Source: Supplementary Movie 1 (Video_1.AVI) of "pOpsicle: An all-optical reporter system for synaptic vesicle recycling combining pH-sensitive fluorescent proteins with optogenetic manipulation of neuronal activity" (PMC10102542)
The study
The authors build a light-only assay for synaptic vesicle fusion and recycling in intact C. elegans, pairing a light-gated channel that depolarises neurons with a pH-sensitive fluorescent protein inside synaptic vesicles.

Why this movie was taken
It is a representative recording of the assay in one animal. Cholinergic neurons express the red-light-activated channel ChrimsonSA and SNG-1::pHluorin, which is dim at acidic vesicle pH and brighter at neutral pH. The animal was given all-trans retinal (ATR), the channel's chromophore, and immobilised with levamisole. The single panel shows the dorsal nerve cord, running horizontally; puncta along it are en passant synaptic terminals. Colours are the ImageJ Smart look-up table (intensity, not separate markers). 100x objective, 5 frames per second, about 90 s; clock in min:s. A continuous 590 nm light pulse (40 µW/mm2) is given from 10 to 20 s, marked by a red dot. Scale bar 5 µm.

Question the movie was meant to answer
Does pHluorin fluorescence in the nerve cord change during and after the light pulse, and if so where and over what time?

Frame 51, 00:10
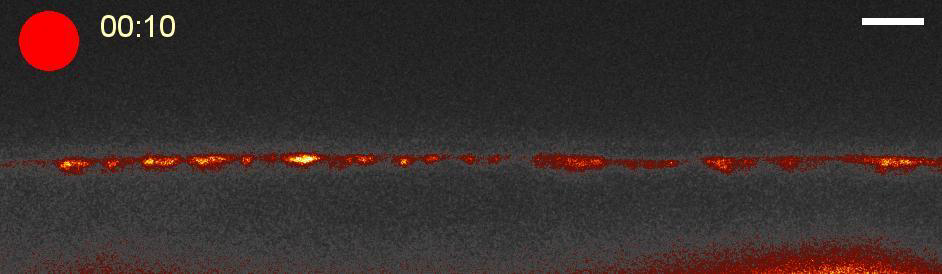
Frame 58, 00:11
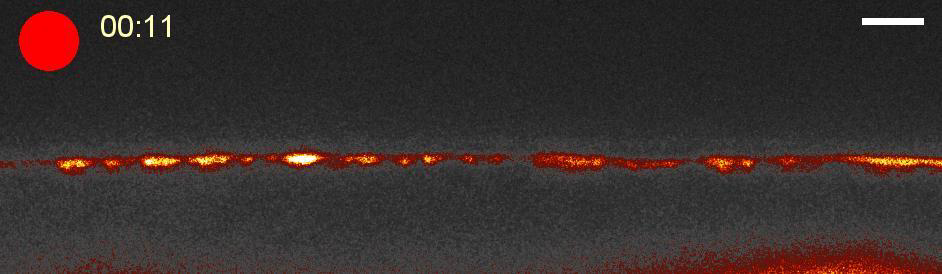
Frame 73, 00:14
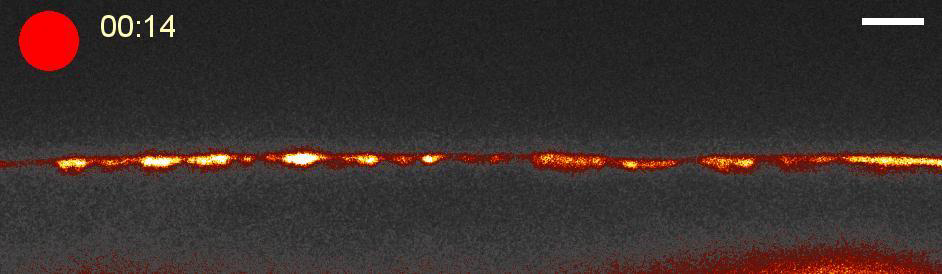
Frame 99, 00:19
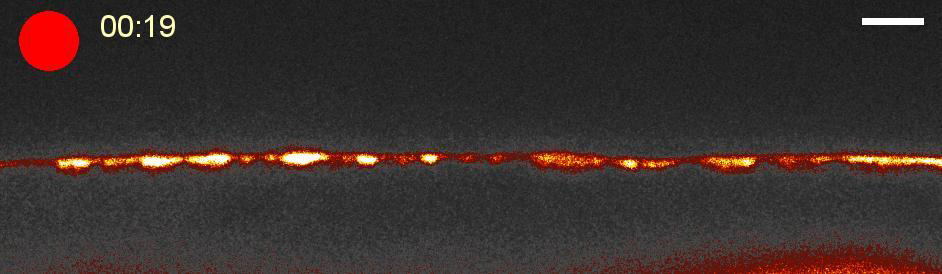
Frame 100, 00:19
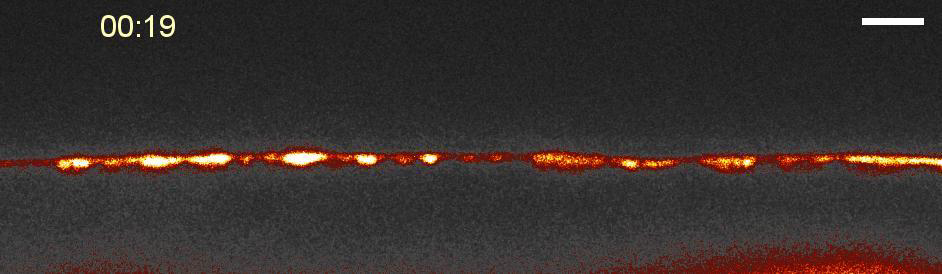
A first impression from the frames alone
Resting brightness does not predict response: strong and near-silent puncta alternate along the cord. Frames: two small puncta that are inconspicuous at rest become among the brightest during the pulse, while small puncta lying between and beyond them gain little. The mid-cord patch has a large resting signal but only a modest gain. Inference: these sites experience the same light field, so release capacity probably differs between them. Neuron class, channel expression, primed vesicles, or transport clusters without release sites could explain it. The alternation would fit interleaved axons of different classes, although that is a guess.

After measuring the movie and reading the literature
Neighbouring synapse-like spots brighten very unequally
When one worm's motor nerves were switched on with light, some fluorescent spots along the nerve cord became about two to three-and-a-half times as bright, while a few spots a micrometre or more away that were about as bright at rest added almost nothing of their own; why the quiet spots are quiet was not tested.

What could not be tested comes first. There is one animal, one pulse, and no measure of total reporter, calcium, release sites or neuron identity. The cause of what follows is therefore untested.

What is seen is unequal brightening. I inverted the false-colour display, corrected drift and measured 24 sites. Two small puncta right of the brightest one about double to more than triple; the spot between them, about as bright at rest, gains 16-23%, and spots either side of the pair 19-38%. Overall gain ranges 8-14 fold. Among adjacent sites matched at rest, 6 of 11, 8 of 13 or 10 of 16 pairs, depending on the mapping, differ at least 3-fold; these pairs share sites, and five come from the same stretch. The contrast survives without inversion, is light-locked, exceeds the no-light null and is already ranked the same about one second into the pulse.

Several measurements go against the first reader. No site is strictly silent: 24 of 24 exceed the worst null. Only 2 of 24 are very weak under every mapping. One supposed quiet punctum (x~489-503) responds. The mid-cord patch is a strong left half and a weak right half. Resting and evoked signals do correlate in unbiased bins along the cord (rho 0.47-0.76), though not significantly among puncta (0.14-0.29). Alternation is at chance in five of six fixed-bin tests.

A new check narrows the quiet spots. The rise at the quietest one is no larger than in the dim gaps either side, so it may contribute nothing itself, merely lying on or beside a lit axon. Blur from the responders into the gaps prevents a firmer statement.

The plain reading is that resting pHluorin mainly shows reporter already outside or poorly quenched, while releasable vesicles are dark. The paper's culture calibration fits this, but per neuron, not per punctum. Bright but unresponsive puncta were described in worm sensory axons (PMC5705214), and boutons of one axon are known to differ (PMC3542534). Stranded reporter, weak synapses and different neurons remain open.

The paper plots the effect in Fig. 2F,G without discussing it. Figs 3-5 and S3 give one value or trace per animal. The RIM movie is weak support: 1 of 6 sites gained clearly more.

Verdict: unequal gain is real in this animal; unequal release capacity is one explanation among several; interleaved classes is a guess. It is a new case of a known kind, useful mainly as a reminder that whole-cord dF/F0 averages over very unequal sites.

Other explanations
Main cause of the quiet spots:
(a) Reporter in transport or secretory compartments or surface clusters without release sites (about 40%). For: PMC5705214 describes such puncta in C. elegans; I and K rise no more than flanking gaps. Against: G and E rise by amounts similar to or below gaps that themselves contain responder blur, so this is not proof; no site is strictly silent.
(b) Synapses of the same axon with different release capacity (about 20%). For: known in hippocampus. Against: nothing shows a shared axon.
(c) Different neurons or classes (DA, DB, AS), or different ChrimsonSA level or excitability (about 30%). For: at I and G the centroid of the rise lies 2-3 px above that of the resting signal. Against: drift of about 3 px; no class marker; alternation mostly at chance in fixed bins.
(d) Drift, defocus, contraction, bleaching, display scaling (about 10%). Against: null gain and sub-second onset. For: late blurring of the patch and end values below rest (0.63-0.83 at I, 0.63-0.87 at the right patch), which make decay differences unsafe.

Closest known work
Nearest opened: PMC5705214 (passages), VGLUT-pHluorin in AWC and ASH of intact C. elegans. Same: puncta that add to F0 but not to fluorescence changes; axon segments scatter, 'potentially consistent with heterogeneity among synaptic regions', not examined further. Differs: identified sensory neurons, natural stimuli, no per-punctum gain.
PMC3542534 (passages): within one hippocampal axon, Pv CV 20-27%, ready-pool CV 40-49%. Same: boutons differ. Differs: calibrated, culture.
PMC9053852 (passages): zebrafish neuromuscular synapses; SV proteins such as VAMP2 and Syt1 have a relatively large surface pool.
PMC8363302 (passages): DA8/DA9 synaptic domains do not overlap; not about release or about different classes.
PMC3457933: abstract opening only.
PMC6671144, Wyatt and Balice-Gordon 2008, 'Heterogeneity in synaptic vesicle release at neuromuscular synapses of mice expressing synaptopHluorin': closest by title, could not be opened.
Left as new: only a per-site description of the unequal gain in the C. elegans cholinergic dorsal cord, in one animal.

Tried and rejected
Averaging displayed colours: replaced by per-pixel inversion. Saturation as source of contrast: rejected (early-pulse ranks). Slow drift: rejected by nulls. Duplicate frames: one pair at frame 50/51, harmless. Regular alternation: not upheld. Two-neurite centroid argument: not relied on because drift is of similar size. Link between gain and retention after the pulse (rho 0.63-0.66) and site-specific recovery: dropped, because baseline drift confounds low-gain sites and focus changes late. The earlier 'I, G and K rises are probably non-zero' is narrowed: the rises are real, but at I, and probably K, they need not be the punctum's own.

